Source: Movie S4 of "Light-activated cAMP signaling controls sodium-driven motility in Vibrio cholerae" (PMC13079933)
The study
The authors film swimming cells of V. cholerae O1 strain AJ10, an isolate from a river in Okinawa, Japan, and test whether and how visible light affects their motility, which is driven by a sodium-powered polar flagellum.

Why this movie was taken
It is one of a set of four recordings in different spectral ranges (400-700, 430-470, 520-570 and 620-680 nm, chosen with band-pass filters). This one is the red band, 620-680 nm. It is a single panel. The caption gives only the species; the strain is taken to be AJ10 without mutation. No fluorescent marker is described; the paper describes its motility videos as dark-field, so colour should not be read as a reporter. The first frame is dim and unlabelled; the last is brighter and labelled "λ 620-680 nm, Light on". The paper gives 60 frames per second for 10 to 20 s for such videos, but many frames in this file are repeats. No clock or scale bar is visible in the two frames checked.

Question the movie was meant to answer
Does the swimming of the cells differ before and during red illumination, in speed or in the number of cells moving?

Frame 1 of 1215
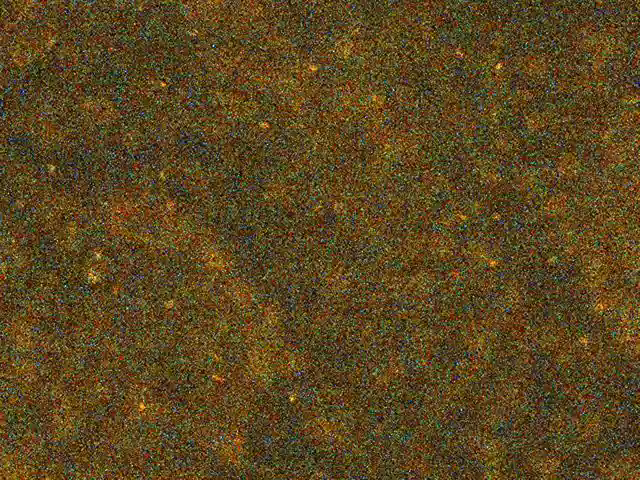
Each *Vibrio cholerae* cell is a small curved rod pushed through the water by a single sheathed flagellum at one pole. From other work, the respiratory pump Na⁺-NQR exports sodium and is the main source of the sodium-motive force (PMC4398553); the ions flow back through the PomA/PomB stators to turn the flagellar motor. Swimming speed therefore reports on the sodium-motive force and stator function, while chemotaxis signalling through CheY sets how often the motor reverses and the cell changes direction. Light could act on the energy supply, on the motor, or on signalling. Red light tests how far any effect depends on wavelength: oxidised flavins, common in blue-light receptors and among the cofactors of Na⁺-NQR itself, absorb almost nothing at 620-680 nm, so a red response would point to another absorber (a flavin radical in the pump is one possibility) or to heating.

The population is probably in its baseline state, before the added red light, as the frame is dim and carries no label. About a dozen faint specks scattered through the field are probably cells scattering light near the focal plane, and the softer patches may be cells above or below it. The cells show no obvious clustering, but sensor noise hides the dimmer ones, so this is no reliable count. One still cannot separate swimming from drifting cells; their displacement over the next frames must set the baseline.

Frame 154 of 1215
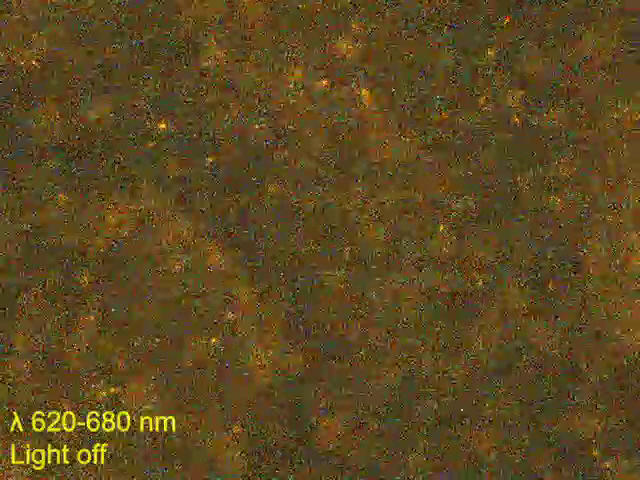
The cells are swimming in their baseline state: the label now reads "Light off", so this interval shows motility without the added red light. Followed every few frames, cells draw straight or gently curved runs in all directions, most advancing somewhat over half a body length every three frames, or about a dozen lengths per second if playback is near 60 frames per second. That would be tens of micrometres per second for cells 2-3 µm long, slower than the 94 µm/s average measured for *V. cholerae* in buffer (PMC8478464). Sodium influx through PomA/PomB therefore keeps most of these motors turning. Noise hides faint cells, and many runs end as the cell leaves the thin focal plane.

A sizeable minority hardly moves. One speck at mid-left and one above centre shift by about a body length or less over the interval, as non-motile or loosely held cells would, though debris is possible. With runs pointing every way beside them, bulk flow is not carrying the cells. The broad soft patches stay put; when noise is averaged out many become rings of similar size, as deposits or cells stuck at one depth out of focus would.

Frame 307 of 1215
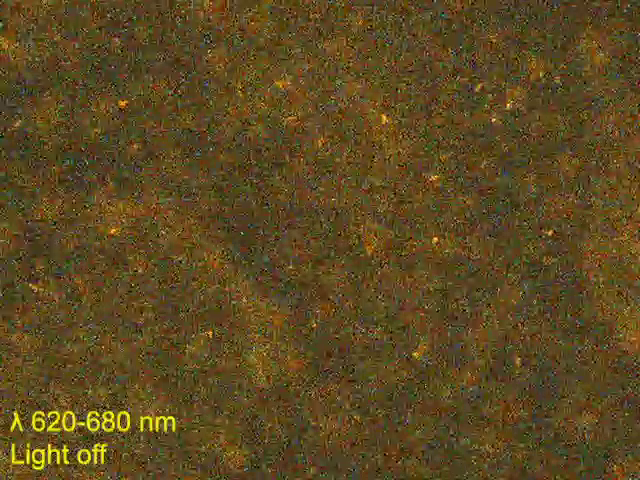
The cells remain in their unstimulated state, with "Light off" throughout, and their swimming shows no trend. The typical swimmer still covers somewhat over half a body length every three frames, as in the interval before, and runs still point in all directions, so the sodium-motive force stays sufficient to turn the motors. Abrupt turns are also visible in single cells: one near mid-left doubles back almost along its own path, as a cell does when its motor reverses. Such turns are few, because most cells cross the focal plane too briefly to be caught turning.

The slow minority is not rigidly fixed. The mid-left speck creeps sideways and fades out of focus, and a speck above centre slides by more than a body length. Non-motile cells wandering in suspension by Brownian motion explain this better than cells glued to the glass. The broad soft patches still hold their positions, supporting fixed background. This steady baseline is what any change under red light must exceed.

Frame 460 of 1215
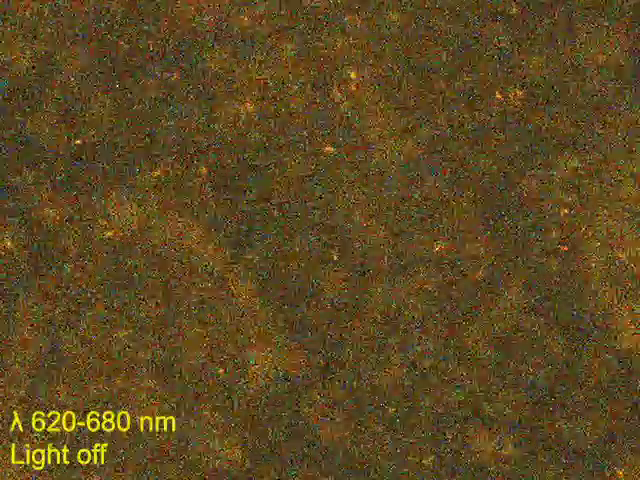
The cells still swim without the added red light, and their speed has not changed: the typical swimmer again covers somewhat over half a body length every three frames, consistent with a maintained sodium-motive force. Somewhat fewer swimming and slow cells are detected than earlier. With so few cells in focus and so much noise, this cannot be read as cells stopping, since the share that swims is about the same.

The mid-left speck followed earlier has gone out of focus. Two neighbours can be mistaken for it: one just inside the curved band, which creeps by a little over a body length and then almost rests, and one below it, which hardly moves. Both vary in brightness, as a cell would when it tilts or shifts in depth and scatters different amounts of light, although noise or debris could look similar. A speck just above the left part of the curved band is steadier, staying within about a body length since the start, and is the better candidate for an attached cell. Any red-light effect must exceed this baseline.

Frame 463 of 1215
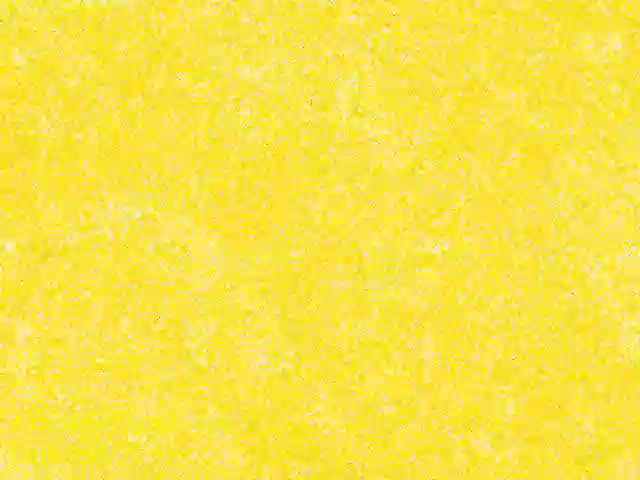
The cells have probably just received the first red light: within three frames the whole field goes from dim to nearly saturated and the "Light off" label disappears. This jump reflects the lamp and the camera exposure, not a burst of scattering or a change in the cells. Most cells are lost in the glare, so their disappearance does not mean they stopped swimming.

Faint pale spots remain near the positions of the mid-left speck and the one right of centre, and some broad patches also persist, as expected for attached or slow objects and fixed background. Over so few frames, though, even a swimmer would move little, and traces of the preceding image could contribute.

Light absorption is almost instantaneous, but in other bacteria chemotaxis signalling takes roughly a tenth of a second or more to alter motor switching, and heating or a loss of sodium-motive force would probably take longer. Any motility response must therefore be judged once the exposure recovers.

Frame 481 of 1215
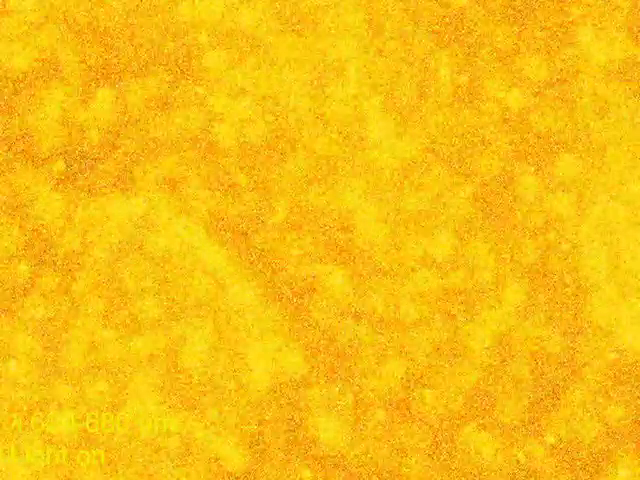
The cells are now under red light, as the returning label "Light on" confirms, but their motor response cannot yet be read. The glare fades only gradually and detail comes back late in the interval, so cells reappear as the exposure recovers, not because they resume swimming. The broad patches and a long curved band look like fixed background or deposits on the glass.

Among the small specks in the upper left, one flickers near the same place through most of the glare, as a tethered or slow cell might, and two more hold position over the last few frames. They could be attached cells, debris or slow drifters. A persistent speck is also easier to detect against the glare than a swimmer, so these do not show that red light arrested motility.

If playback is near 60 frames per second, about 0.3 s has passed, probably enough for chemotaxis signalling to affect motor switching, but no speed change or reversal is visible.

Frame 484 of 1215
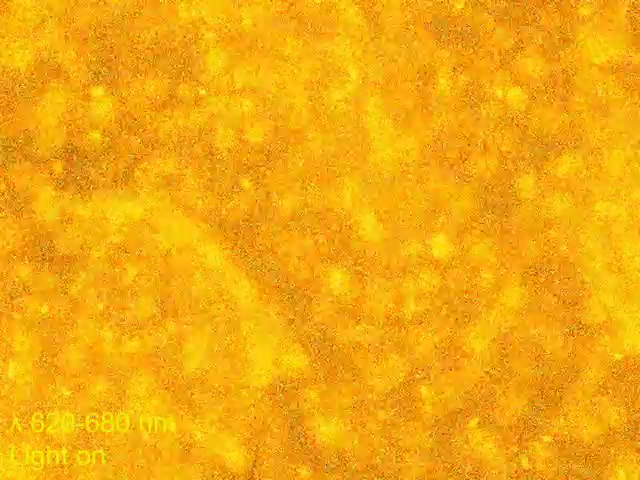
The cells show no readable motor response yet. More of them can be seen only because the glare is still fading, so the extra specks are not newly recruited swimmers. In the upper left, the speck just above the curved band stays in place, and so does one to its right, while two near the top sharpen out of patches that were already faintly there. They are probably attached or slow cells, or debris. If playback is near 60 frames per second, only about 0.05 s has passed. A swimmer would then move just a few micrometres and few cells would be expected to reverse, so holding position here is weak evidence of non-motility.

A short curved speck left of centre is no longer distinct. It may be a cell that swam off or tilted, or just noise.

The added light also changes how easily cells are detected, so speck counts before and after it are not comparable. Displacement over the coming frames is the fairer test of whether sodium-driven swimming has changed.

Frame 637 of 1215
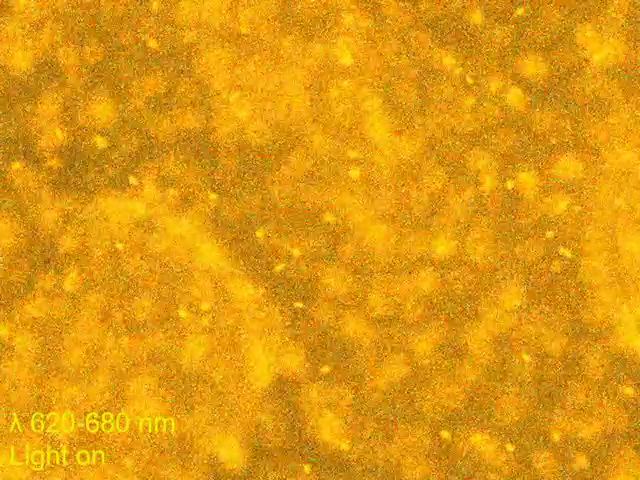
The cells are still swimming under red light, with no sign of a general stop. As soon as the fading glare lets them be followed, about 0.2-0.3 s after light onset if playback is near 60 frames per second, swimmers are already moving at close to their baseline pace. Over the whole interval the typical swimmer is about as fast as before the light, at most slightly slower, so sodium influx through PomA/PomB keeps driving the motors.

One cell just below the centre shows its motor switching. It turns back on its own path, retraces it for about 23 frames (roughly 0.4 s), then veers by about 90° into a new run. In other work this sequence is *V. cholerae*'s reversal and flick: backward runs average 0.17 s, and flicks turn the cell by about 90° (PMC8478464). Motor reversal therefore still works 1 s or more into red light; a single cell cannot show whether its rate has changed.

The speck just above the left part of the curved band stays within a small wobble while its brightness varies. It was already there before the light, so red light did not stop it. One of the specks near the top is soon gone, so it was probably a passing cell. More rods are distinguishable than before, but the added light alone could explain this.

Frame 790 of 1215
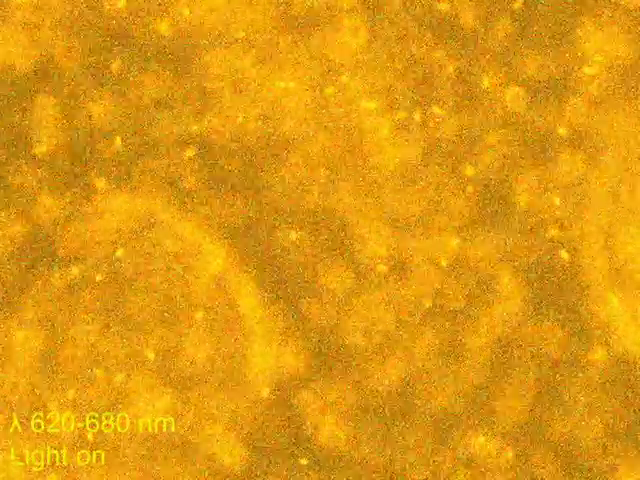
The cells keep swimming under red light. If playback is near 60 frames per second, exposure has now lasted about 5 s, and swimmers remain almost as fast as before the light, with a typical pace roughly 10-15% lower. So small a difference, from a few dozen sightings in noisy video, is not clear evidence of slowing, but it rules out a large loss of sodium-motive force or stator function, and equally a strong stimulation. A few cells still double back, so motor reversal persists. Several rods lie in a loose line above centre by the end where none persisted before. They move separately, some swimming and some nearly still, so this is no cluster forming.

At the right, one speck stays within about a body length while its outline alternates between a short rod and a dot. This suggests a non-motile or loosely held cell tilting or rotating, by Brownian motion or motor torque. The speck above the left part of the curved band is obscured late, then seen again.

Many soft patches, and that speck with them, fade briefly while the curved band remains; a slight focus shift or video processing could explain this without any change in motility.

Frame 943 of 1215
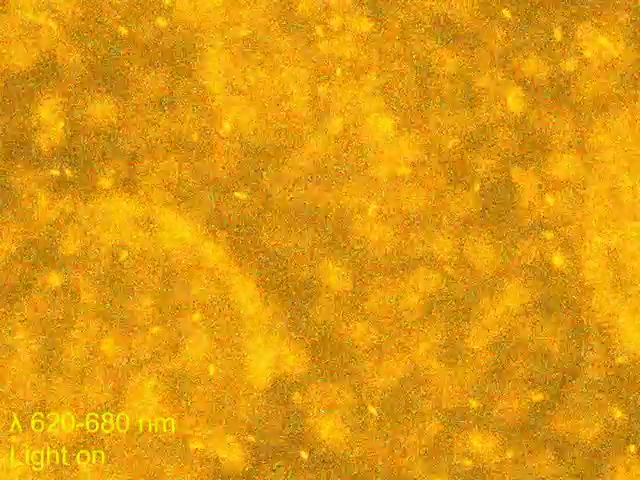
The cells are still swimming at about 8 s of red light, if playback is near 60 frames per second, with no general slowdown or stop. The typical swimmer stays within about 10% of its pace before the light, and runs still point in many directions. The loose line above centre has broken up, supporting separate swimmers rather than a cluster. This fits motors still powered by sodium influx.

A minority barely moves, but most of these cells are creeping rather than fixed. The speck just inside the curved band and the one at the right each shift by several tenths of a body length, and one near the lower edge climbs by more than a body length, in different directions. Taken together, the slow cells' squared displacement grows in proportion to time, as expected for Brownian wandering; a firmly attached cell would level off. They are probably non-motile cells suspended near the focal plane, possibly debris, and such unlike shifts argue against stage drift or flow. The one inside the band was already creeping the same way before illumination, so red light did not stop it.

The soft patches have returned, so their fading was a temporary imaging effect.

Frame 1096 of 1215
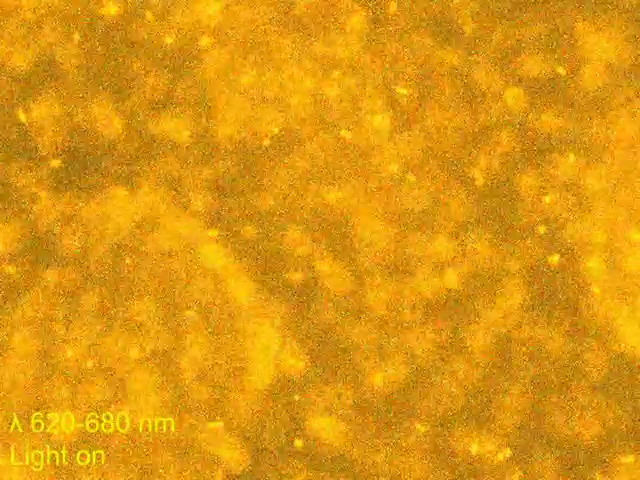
The cells keep swimming at about 10 to 11 s of red light, if playback is near 60 frames per second. Runs still cross the field in many directions and some cells turn sharply or double back. The typical swimmer covers slightly over half a body length every three frames, about 15% less than before the light. This argues against a severe collapse of the sodium-motive force even on this slower timescale. A mild slowing is possible, but the difference is small and the added light changes which cells can be seen.

Just above the left part of the curved band, two specks become a loose group of about four or five and then scatter again. They pivot and slide past one another independently, so they probably crossed the same area by chance or briefly lingered near the glass. So short-lived a grouping gives no support for aggregation or attraction to light.

The speck inside the band, the one at the right and the one near the lower edge are all still present, creeping by less than a body length or so. Non-motile cells, or debris, in slow Brownian motion fit this better than attached cells. Because they creep in different directions while neighbours run straight, the runs are swimming rather than bulk flow.

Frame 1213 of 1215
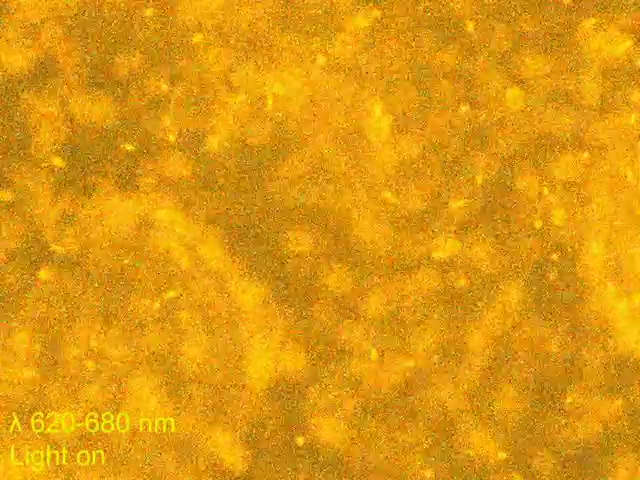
The cells are still swimming as the movie ends, about 12.5 s into red light if playback is near 60 frames per second. The typical swimmer runs within about 10% of its pace before the light, so sodium influx still powers the motors of the swimming cells.

A few cells stay put while their neighbours run. The speck just above the left part of the curved band, present since before the light and held within about a body length, switches between dot and short rod, as an attached cell tilting or rotating might. The specks inside the band, at the right and near the lower edge are also still there, but have crept from their earlier places, so they are more likely suspended non-motile cells. Below the band's left end, a compact speck has replaced a broader blur that was already there well before this interval and has been sliding slowly; it is an object drifting into focus, not a swimmer landing, and no evidence of red-induced arrest.

Overall, neither speed nor the share of cells swimming rises under red light. Both stay close to baseline, speed perhaps slightly lower, which argues against a strong effect in either direction. Too few turns were caught to compare reversal rates.

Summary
*Vibrio cholerae* swims by letting sodium ions flow through PomA/PomB stators, which turn a single sheathed polar flagellum. From other work, Na⁺-NQR maintains the ion gradient and CheY signalling sets reversals. Times assume playback near 60 frames per second. From 0 to about 7.6 s (frames 1-460), without added red light, cells drew straight or curved runs in all directions, typically covering somewhat over half a body length every three frames. A sizeable minority only crept. This is active swimming rather than bulk flow.

Red light began at about 7.7 s (frame 463). Glare hid the cells at first, but by about 0.2-0.3 s (frames 475-496) swimmers could be followed again at close to baseline pace. At about 9 s (frames 535-558) one cell doubled back and then veered by about 90°, the reversal and flick known for this species. Swimming continued to the end at about 20 s, with no stop and no speeding up. Most slow cells wandered as non-motile cells in Brownian motion do; one above the curved band held its place throughout. Brief groupings dispersed.

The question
Red light produced no marked difference in swimming. Averaged over the recording, swimmers moved about 7% less per frame during light than before (6.4 against 6.9 pixels every three frames; 95% intervals 6.2-6.6 and 6.7-7.1). Among the cells detected, 53% were swimming during light and 56% before, which does not differ clearly. More swimmers are detected under light, but not once noise is added to make cells about as hard to see as before.

The slight slowing may not be biological: it is one recording, the visible cells differ, and even frame timing is assumed. A speed rise like that in the companion recordings is not seen here. Measured the same way, swimmers there moved about 30% (400-700 nm), 60% (430-470 nm) and 25% (520-570 nm) farther per frame after the light came on. Red therefore appears to be the ineffective band, though light intensities are unknown here. The first 0.2 s of light is hidden by glare, and too few turns were caught (5 before, 11 during) to compare reversal rates.

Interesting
1. Under red light a cell reversed, swam back for about 23 frames (0.4 s), then turned by about 98° (frames 535-558). A reversal and flick is the likely reading; a chance turn at a surface is possible. Backward runs average 0.17 s in other work (PMC8478464), so this one is long. Three-dimensional tracking of many cells in each band, with light-off controls, would show whether light changes run lengths.

2. Slow cells spread in proportion to time (mean squared displacement about 17, 40 and 106 square pixels after 60, 120 and 240 frames), which suggests suspended, non-motile cells. One already creeping inside the curved band before light kept creeping during it. They may have stopped motors or lack flagella. Staining flagella and membrane potential in the same cells would separate these.

3. One speck above the left part of the curved band stayed within about a body length all movie while alternating between dot and short rod. It could be a cell tethered by its flagellum or pili, or debris. Rotation by the motor is uncertain. High-speed filming with and without sodium, or of a stator mutant, would test it.

